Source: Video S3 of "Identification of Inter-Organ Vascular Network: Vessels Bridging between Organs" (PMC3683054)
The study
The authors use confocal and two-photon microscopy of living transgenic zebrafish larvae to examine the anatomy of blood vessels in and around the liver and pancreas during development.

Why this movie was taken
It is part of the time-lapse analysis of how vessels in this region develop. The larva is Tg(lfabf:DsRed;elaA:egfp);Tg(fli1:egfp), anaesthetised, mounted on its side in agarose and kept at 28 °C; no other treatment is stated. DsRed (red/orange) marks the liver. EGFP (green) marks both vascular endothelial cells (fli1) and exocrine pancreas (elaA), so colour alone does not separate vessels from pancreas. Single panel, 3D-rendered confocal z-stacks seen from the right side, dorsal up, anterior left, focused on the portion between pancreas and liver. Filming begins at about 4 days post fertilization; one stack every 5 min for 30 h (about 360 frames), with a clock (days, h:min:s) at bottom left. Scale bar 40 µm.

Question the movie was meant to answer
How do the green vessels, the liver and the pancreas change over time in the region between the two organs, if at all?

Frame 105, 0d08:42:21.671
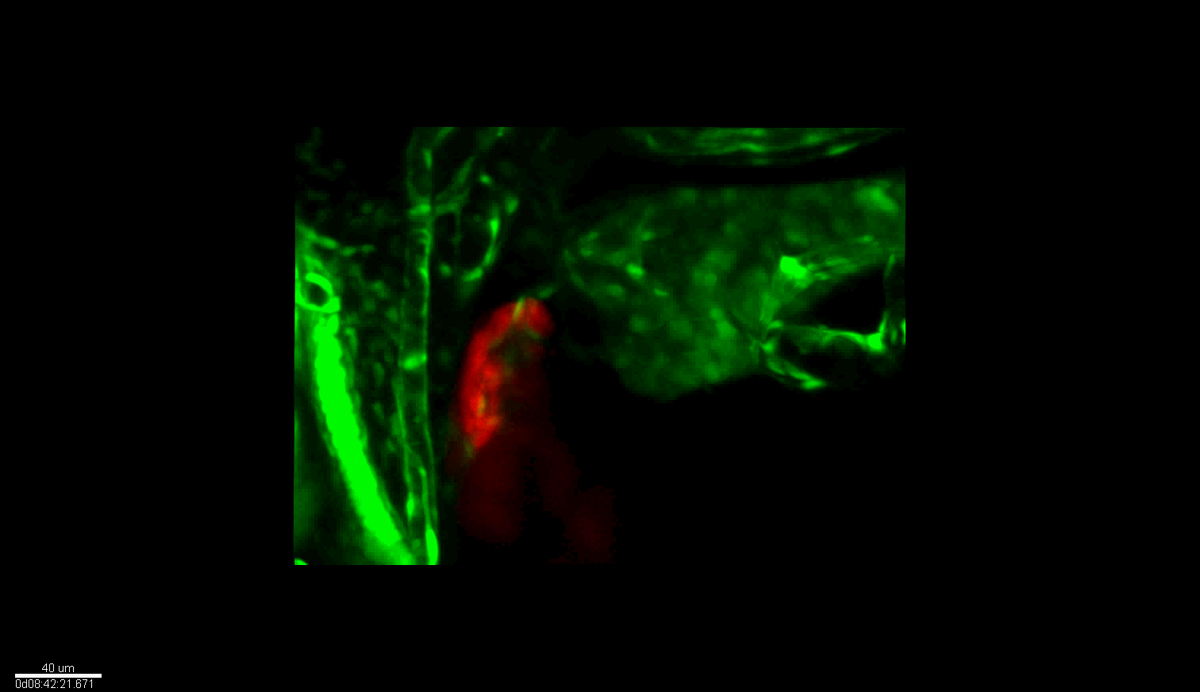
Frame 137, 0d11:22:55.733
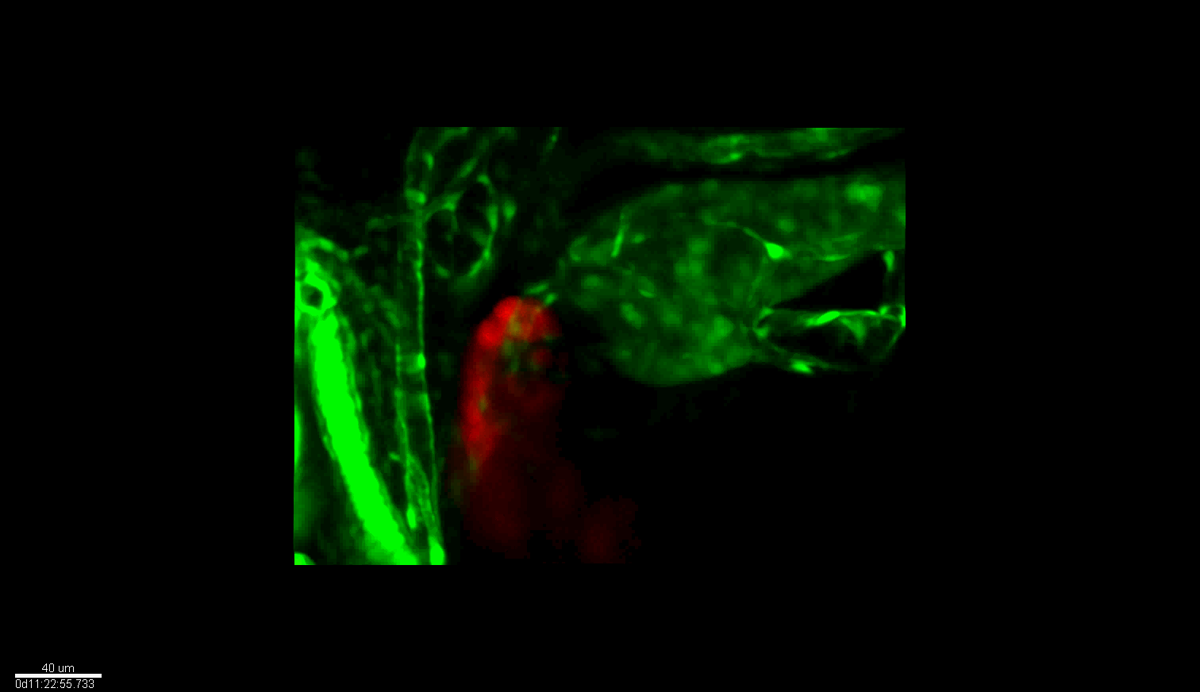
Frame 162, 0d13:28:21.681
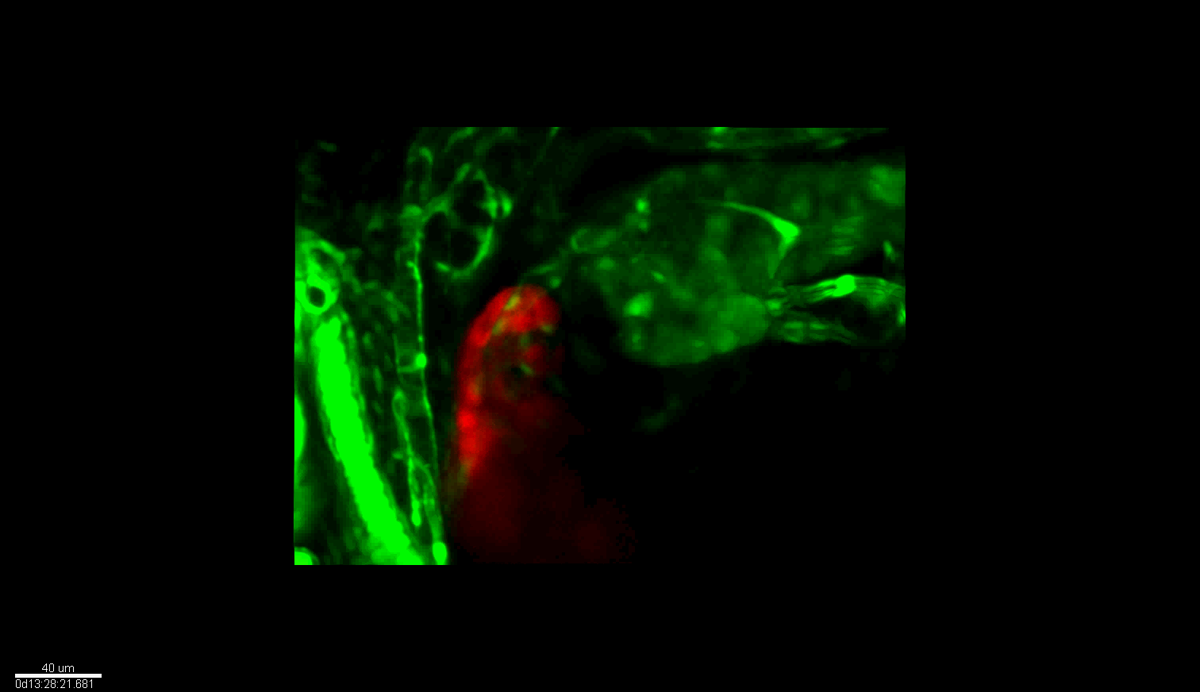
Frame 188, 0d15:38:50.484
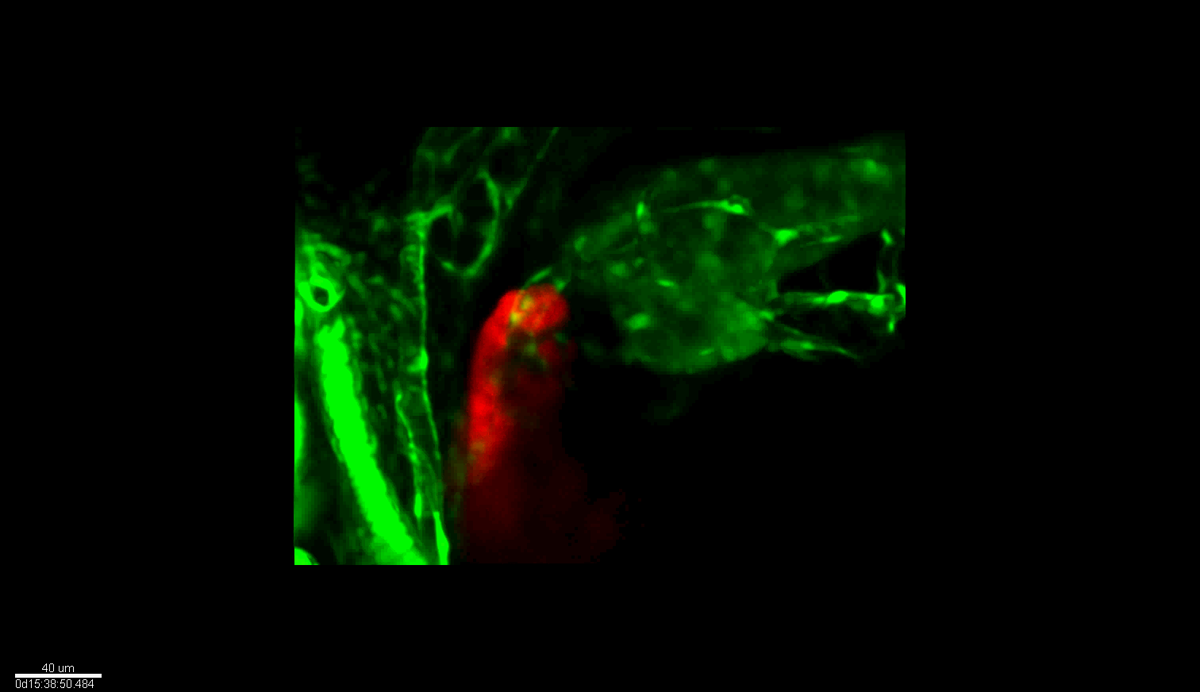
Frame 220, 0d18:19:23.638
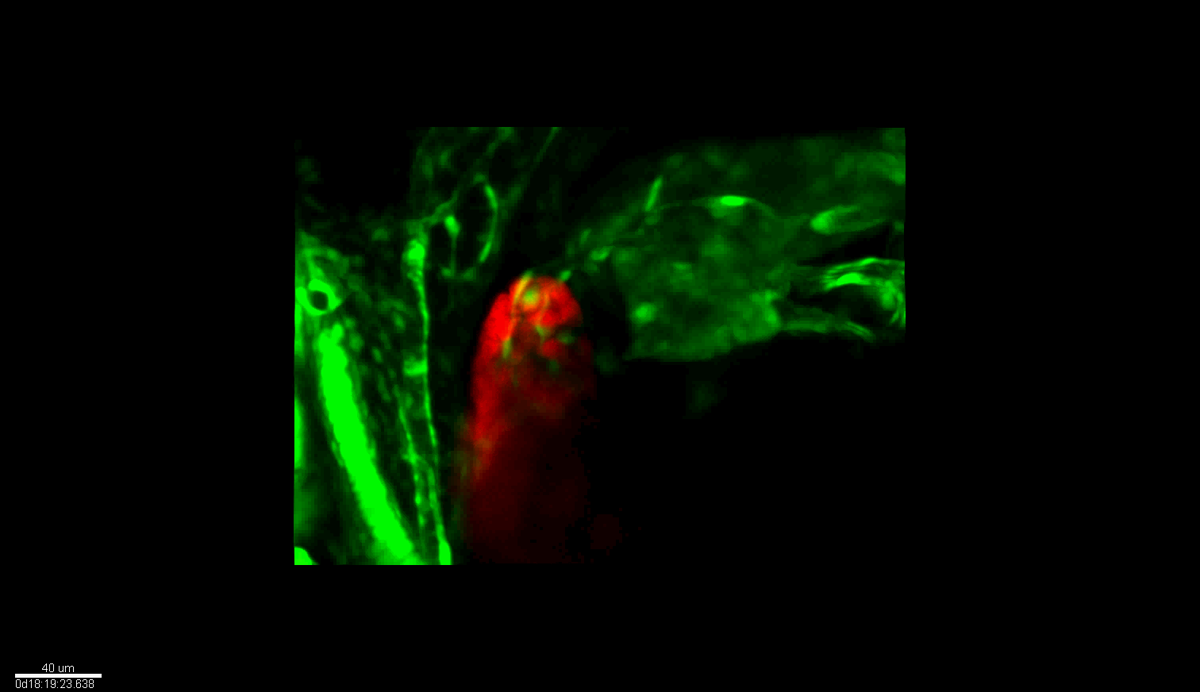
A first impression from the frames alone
Separate EGFP segments line up into a probable vessel bridging liver and pancreas. Seen: no bridge is clear at the start. A short strand projects from the liver tip early, segments multiply and nearly reach the pancreas by frames 124-137, and align by about frame 162. They weaken and persist, and a beaded path with a swelling links to the pancreatic branch point late. This addresses the movie's question directly. Established: pancreatic and gut blood generally enters the liver by portal vessels. Inference: the bridge may assemble from discontinuous segments or cells rather than from one advancing sprout. Gradual turning of a deep existing vessel into view is a strong alternative, and elaA:egfp tissue could contribute signal.

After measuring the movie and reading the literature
Thin vessel grows from liver toward the pancreas
In one living zebrafish larva, two bright bodies left the tip of the liver one after the other and a green bridge to the pancreas appeared within about half a day; this is the vessel the authors named V1LP and filmed this movie to show.

Three tests this finding needs cannot be run: there are no raw z-stacks to show depth, no nuclear or membrane marker to show what each green body is, and no second movie of this vessel. Everything below is one larva seen in projection.

At four days the liver and pancreas lie about 27 µm apart here and no green path joins them. Over the next half day one appears at the dorsal edge of the gap. The weakest point on the brightest liver-to-pancreas path is 5-11 grey levels up to frame 84, 26 by frames 106-124 and 47 by frames 161-180, then near 40. Overall green falls meanwhile, so this is not gain drift. The ventral control is near zero but could not be computed during frames 85-140. The first reader's observation stands.

The suggested mode, separate pieces lining up, is not supported. A thin strand joined in projection to a vessel inside the liver pokes out from about frame 25 and fades. Then two bodies emerge from the same tip in turn. Both of the two that could be tracked start at or inside the liver outline, and move out at about 4.1 and 4.8 µm/h. The tracks are jumpy, and the second fails after frame 120. Green between them exceeds twice background in 16 of 21 frames; in 5 it does not. I infer a sprout with cells in file, but the bodies later lie side by side, so two strands or two walls remain possible.

A buried vessel turning into view is the main rival. Liver, pancreas and anterior vessels mostly shift under 3 pixels while the bodies leave, with brief jumps of 5-6, which argues against it. The pancreas then moves up to 15 pixels at frames 132-156, so the neat alignment near frame 162 is partly tissue movement. Liver growth helps close the gap, mostly later.

Video S4 shows a different bridge growing the other way, and S2 is a short blood-flow clip, so neither repeats this.

The source paper already reports the finding. It names the vessel V1LP, says it emerges from liver at 4-4.5 days and invades pancreas by 5.5 days, and prints matching frames with arrows. It finds the vessel in 5 of 15 larvae, with faint filling and no blood cells in 15 minutes. Only the order and speed of two bodies is left over, and that is ordinary sprouting. Real, correctly seen, already in print.

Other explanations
(a) Existing deep vessel turning into view, 12%. Against: bodies move about 9 µm off the liver edge while registered shifts of liver, pancreas and anterior vessels in frames 84-124 are mostly under 3 px (1.4 µm). For: single jumps to 5-6 px in that window, and the pancreas moves up to 15 px at frames 132-156, so the alignment near 162 is partly tissue movement. Decisive test, the raw stacks, cannot be run.
(b) Separate pieces joining in place, about 6%. Against: 2 of 2 tracked bodies come from the liver. For: 5 of 21 frames without a clear link; later peaks in the gap (e.g. frame 128) were not traced to an origin.
(c) elaA:egfp acinar tissue, about 2% for the two bodies, which come from the liver side; it may add haze at the pancreatic end.
(d) Liver growth narrowing the gap: contributory. Red area about doubles (6,300 to 13,000-15,000 px), mostly after frame 150, after the bodies emerged.

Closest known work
Nearest: PMC3683054, the source (opened): same vessel, same movie, same direction. Left over: only the serial exit of 2 bodies and their speeds, in one larva. PMC4689221 (passages opened): liver vessels arise from anterior cardinal and subintestinal veins by 72 hpf; earlier stage, no liver-to-pancreas sprout in the passages read. PMC13511000 (passages opened): endothelial cells migrate out of the dorsal aorta to form an anterior gut-artery link at 38-58 hpf; similar cell exit, other vessel and stage. PMC3795766 (not opened, search abstract): sprout connection and cell rearrangement in an eye vessel.

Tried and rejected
First brightest-path measure let paths run through the liver late and gave up to 200; limited and redone, late values still excluded. Ventral control undefined for frames 85-140. Automatic gap collapses to about 1 px from frame 143 as bridge merges with the pancreas mask. The hand-matched speed for body 2 (5.6 µm/h, from a check peaks) is replaced by the 4.8 µm/h fit; the track is not usable after frame 120. A pancreas-side sprout was looked for; a spot near (568,262) at frames 115-137 cannot be separated from pancreas.

